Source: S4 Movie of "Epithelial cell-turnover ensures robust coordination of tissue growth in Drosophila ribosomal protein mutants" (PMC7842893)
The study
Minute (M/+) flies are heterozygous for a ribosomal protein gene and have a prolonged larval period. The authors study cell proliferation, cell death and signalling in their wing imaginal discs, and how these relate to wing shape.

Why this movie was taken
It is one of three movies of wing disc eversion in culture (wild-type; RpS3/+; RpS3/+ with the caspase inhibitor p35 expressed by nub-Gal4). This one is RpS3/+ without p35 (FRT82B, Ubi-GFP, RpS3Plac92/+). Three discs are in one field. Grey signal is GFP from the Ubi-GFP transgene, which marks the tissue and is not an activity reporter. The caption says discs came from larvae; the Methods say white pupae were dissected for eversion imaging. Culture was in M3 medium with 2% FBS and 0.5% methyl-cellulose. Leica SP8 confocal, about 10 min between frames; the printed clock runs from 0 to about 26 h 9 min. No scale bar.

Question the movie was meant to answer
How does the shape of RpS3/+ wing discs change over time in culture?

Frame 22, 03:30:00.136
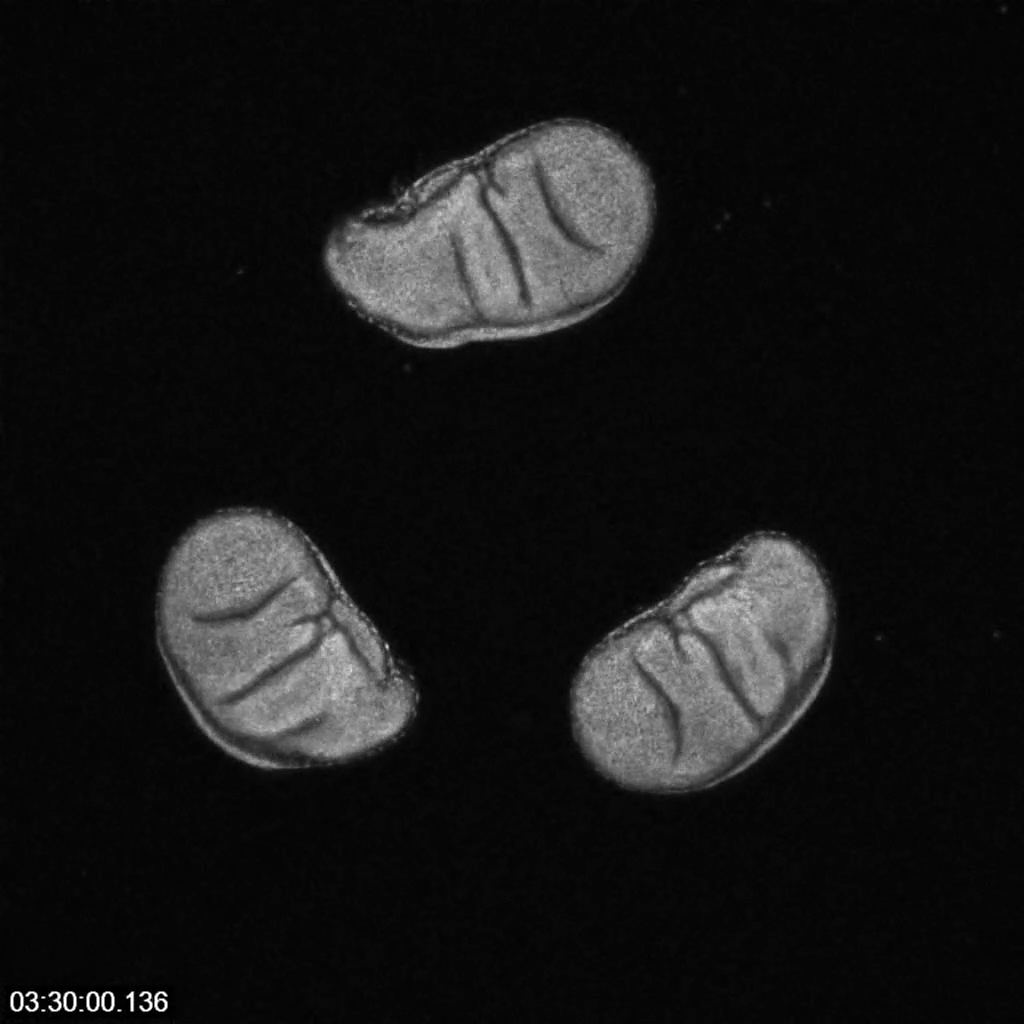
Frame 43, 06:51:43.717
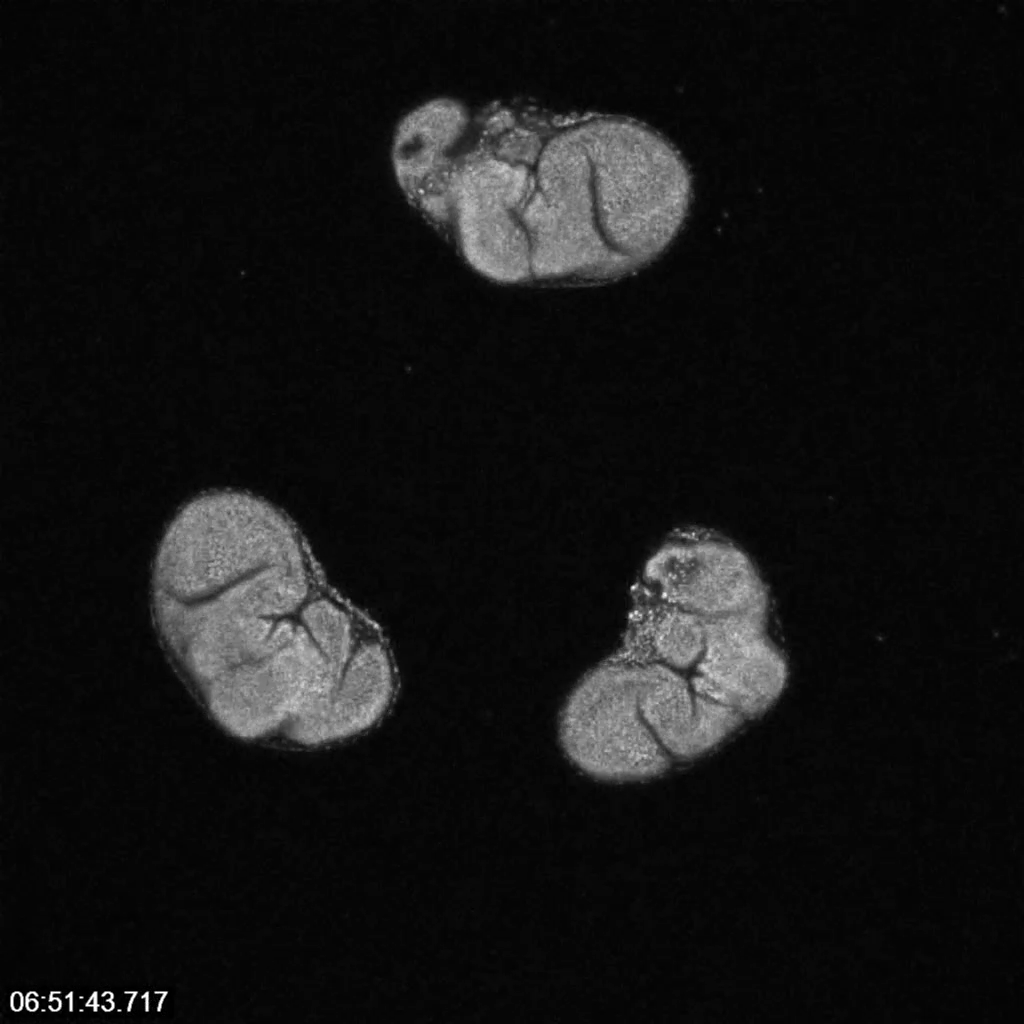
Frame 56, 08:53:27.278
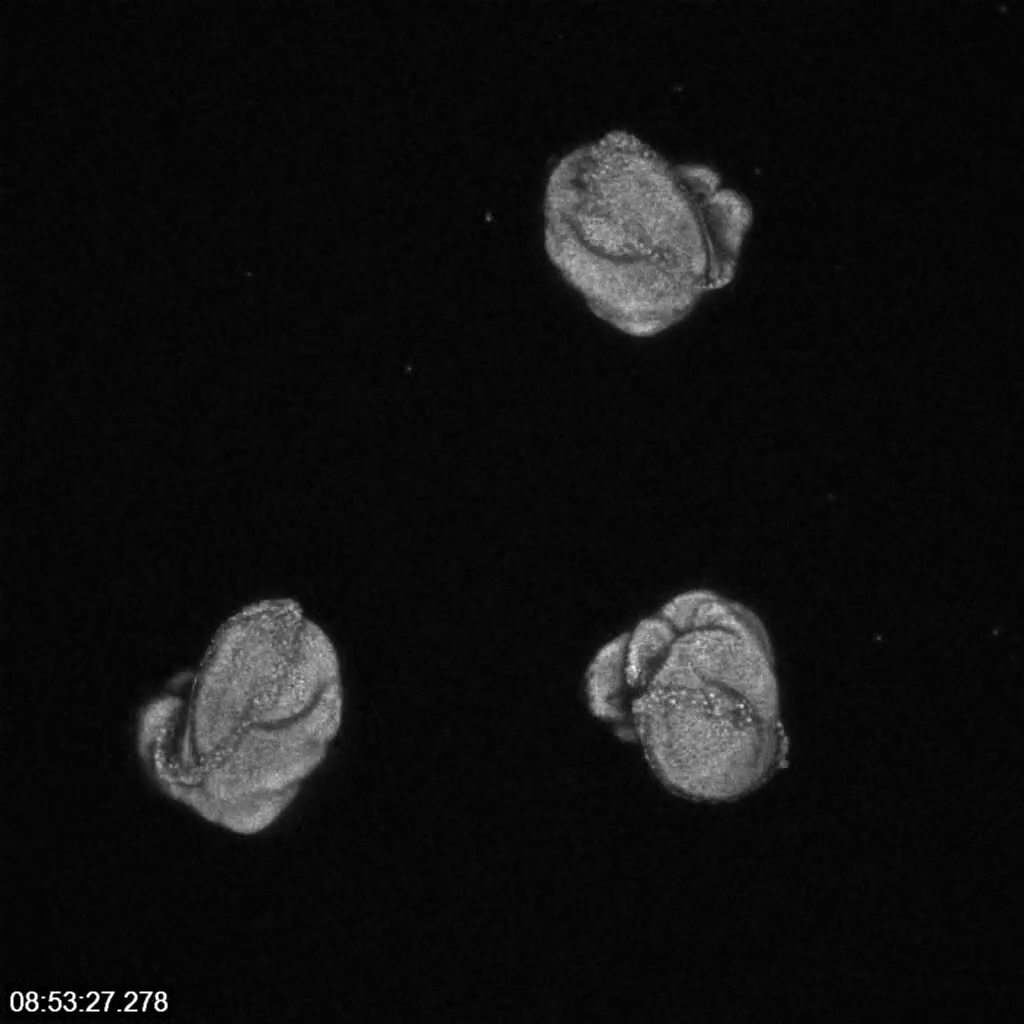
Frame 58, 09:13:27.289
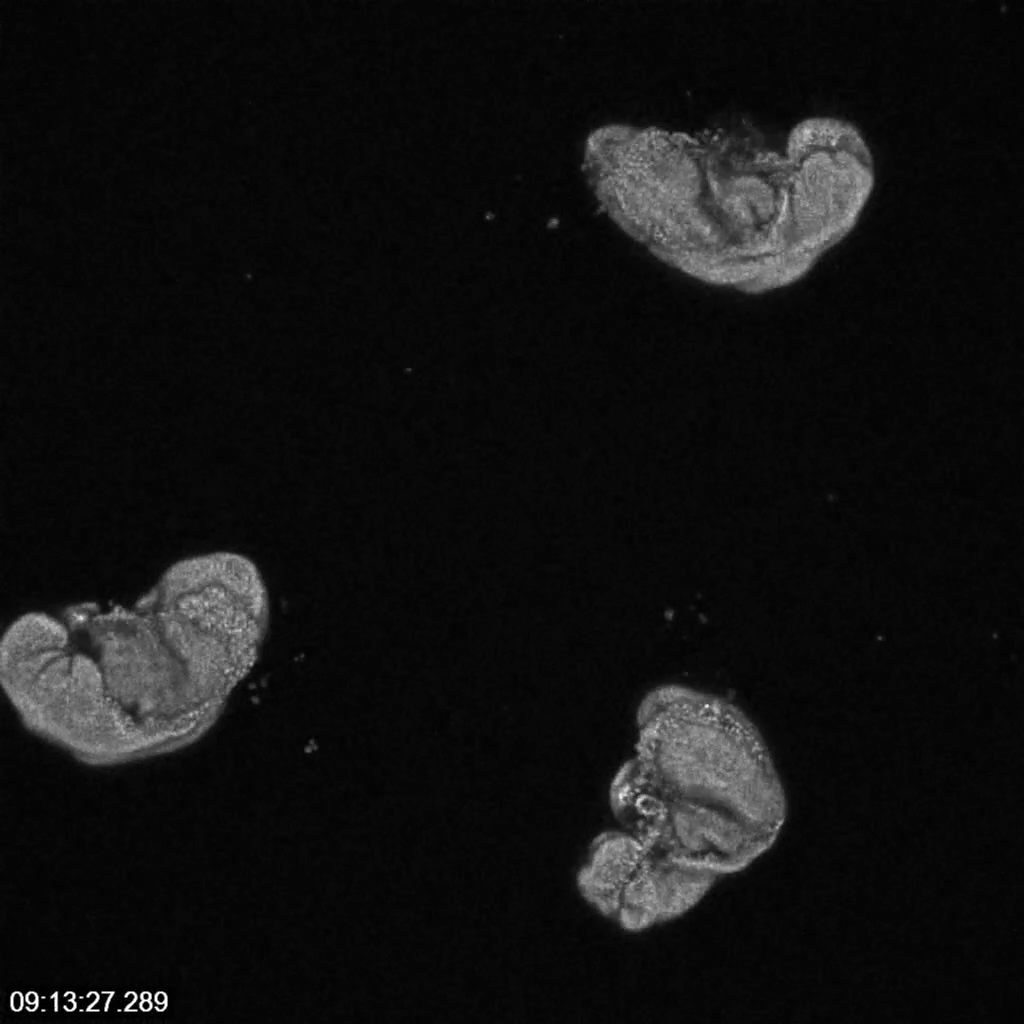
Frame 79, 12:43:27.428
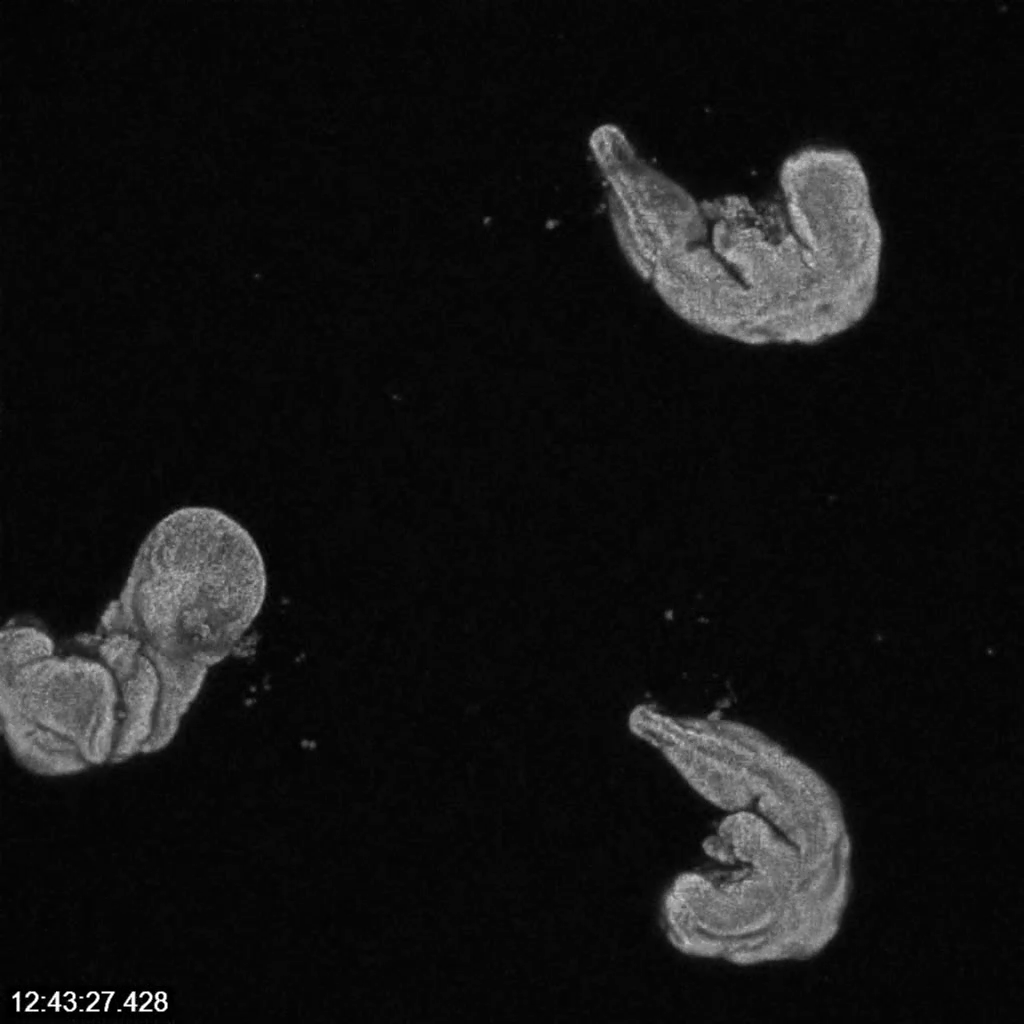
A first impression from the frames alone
At opening, the notum swings to the opposite side of a nearly stationary pouch, reversing each disc's outline handedness, like a page turning. Seen: at 8 h 11 each disc has its pouch at one end and its notum at the other. At 8 h 53 all three are compact and look stacked in depth. By 9 h 13 to 9 h 33 the notum lies on roughly the opposite side, while the pouch or young blade stays near its old place. The concavity still faces about the same way in the field, so blade and notum have swapped ends around it. An in-plane rotation cannot reverse handedness, so the notum must have passed over or under the pouch, or the sheet must have reversed its bend. A faint isolated body between the upper and lower-right discs keeps its place, so stage drift is not the cause. The notes describe rolling and springing open, not this shared reversal around a fixed pouch. Inference: the pouch may be anchored to the dish or held by its covering while stored bending is released through the hinge. This gives the curvature-inversion idea a specific geometry.

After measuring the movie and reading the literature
Opening fly wing discs swap ends
In one movie, as three cultured fly wing discs turned inside out, the part that forms the back of the thorax travelled within about 80 minutes to another side of the nearly stationary wing part, which is probably ordinary bend reversal followed by the disc coming to rest on its side.

The claim's cause cannot be tested here: the movie has no depth, no marker of the sheet's faces, and no record of which face was up. One test that could be run, looking for the same end swap in wild type, came out negative (0 of 2 discs).

What is seen is sound. In 3 of 3 RpS3/+ discs of this movie, between frames 51 and 60 (about 80 min), the notum moved 318-381 px while the pouch centre moved 14-72 px. The pouch-to-notum direction turned by 169, 161 and 102 degrees, the last being short of a full swap. The largest outline concavity, located automatically, changed hand between those frames in all three. It is weak before opening, and the lower-left disc at frame 1 gives the other hand. Static specks and the small change across the restart exclude drift or a knock.

Two details of the first reading need narrowing. The notum is hidden behind the pouch in the top disc but passes visibly round the flank in the lower-right disc. And only the centre of the pouch is still; in the lower-right disc its free end reverses direction.

In the wild-type movie both discs evert with their axes turning only about 18 degrees. In the p35 movie two discs show no swap and one is ambiguous. I first thought handedness reversed in wild type too, but the automatic concavities were inconsistent there, and I have dropped that claim. With one movie per genotype and mounting uncontrolled, no effect of RpS3 can be inferred.

The likeliest account is familiar: the tissue bends behind the pouch, leaves its covering, reverses its bend and settles on its flank as a U. The pouch stays in view while the notum crosses, which argues against a purely rigid roll. Anchoring of the pouch remains possible and untested.

The source paper pictures the swap in S2G Fig, evidently the lower-right disc with its pouch in green, without remarking on it; the text concerns only apposition of the blade surfaces. PMC13728232 reports cultured discs turning from concave to convex within 5 min, dependent on ROCK and matrix breakdown. What is left as new is a small geometric description in three discs; two older papers that may already show it could not be opened.

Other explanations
1. Pouch held to the dish or by its covering while bending is released through the hinge (first reader): about 15%. For: pouch centres moved 14-72 px against 318-381 px for the notum in 3 of 3 discs. Against: the pouch reverses direction in place in the lower-right disc, and no adhesion was tested. In wild type, where ends do not swap, the pouch centre did move (126-340 px, though over much longer intervals), which neither proves nor excludes anchoring.

2. Whole disc rolls over as one rigid body: about 10% as sole cause. Against: shape changes greatly and the pouch face stays in view during the crossing. A partial roll onto the flank is probably part of the best explanation.

3. Drift, dish disturbance or restart: below 3%.

4. Swapped labels: below 5%. Lobes are followed frame by frame and the authors' green pouch marking agrees for the lower-right disc; the other two discs have no such check.

5. RpS3 genotype effect: cannot tell, about 5%; 3 discs of one movie against 2 of one wild-type movie, with mounting uncontrolled.

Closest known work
Nearest opened: PMC13728232. Cultured wing discs first bend concave, with the pouch protruding and the notum and hinge as rim, form a hook at the edge, then turn convex within 5 min; this needs ROCK and MMP activity and is said to set wing orientation. Same: tissue, methyl-cellulose medium, 10-15 min confocal frames, general sequence. Differs: ecdysone added, not Minute. Left as new: only the description of the notum changing sides around a nearly still pouch in 3 discs, absent from the passages read.

PMC11637009 (opened at passages): pouch from dome to bilayer, peripodial removal, whole-disc cross-sections; no end swap in passages read. PMC6035286 (passages): matrix removal and elongation. PMC7718746 (passages): peripodial transition needed for eversion. PMC6589077 (listing only): leg disc opening. The Aldaz 2010 and 2013 papers, likely places for this movement, were not in the open collection.

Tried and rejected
Drift and restart disturbance: rejected. Label swap: rejected by tracing and, for one disc, the authors' marking. Hidden passage under the pouch in all discs: rejected by the lower-right disc. End swap as a general feature of eversion: rejected by 0 of 2 wild-type discs. Handedness reversal in 5 of 5 discs: my own earlier claim from hand landmarks, withdrawn. In the automatic test the wild-type top disc has its concavity on the same hand at frames 1 and 28 as after opening (frame 10 differs), and the wild-type lower disc varies before opening; its frame 73 gives the opposite hand to frame 62, with a roughly placed axis. Segmentation centroids alone mix pouch and notum. Specks C-E before frames 56-57 are disc tissue and were not used as fiducials. p35 discs are too wrinkled to score handedness.

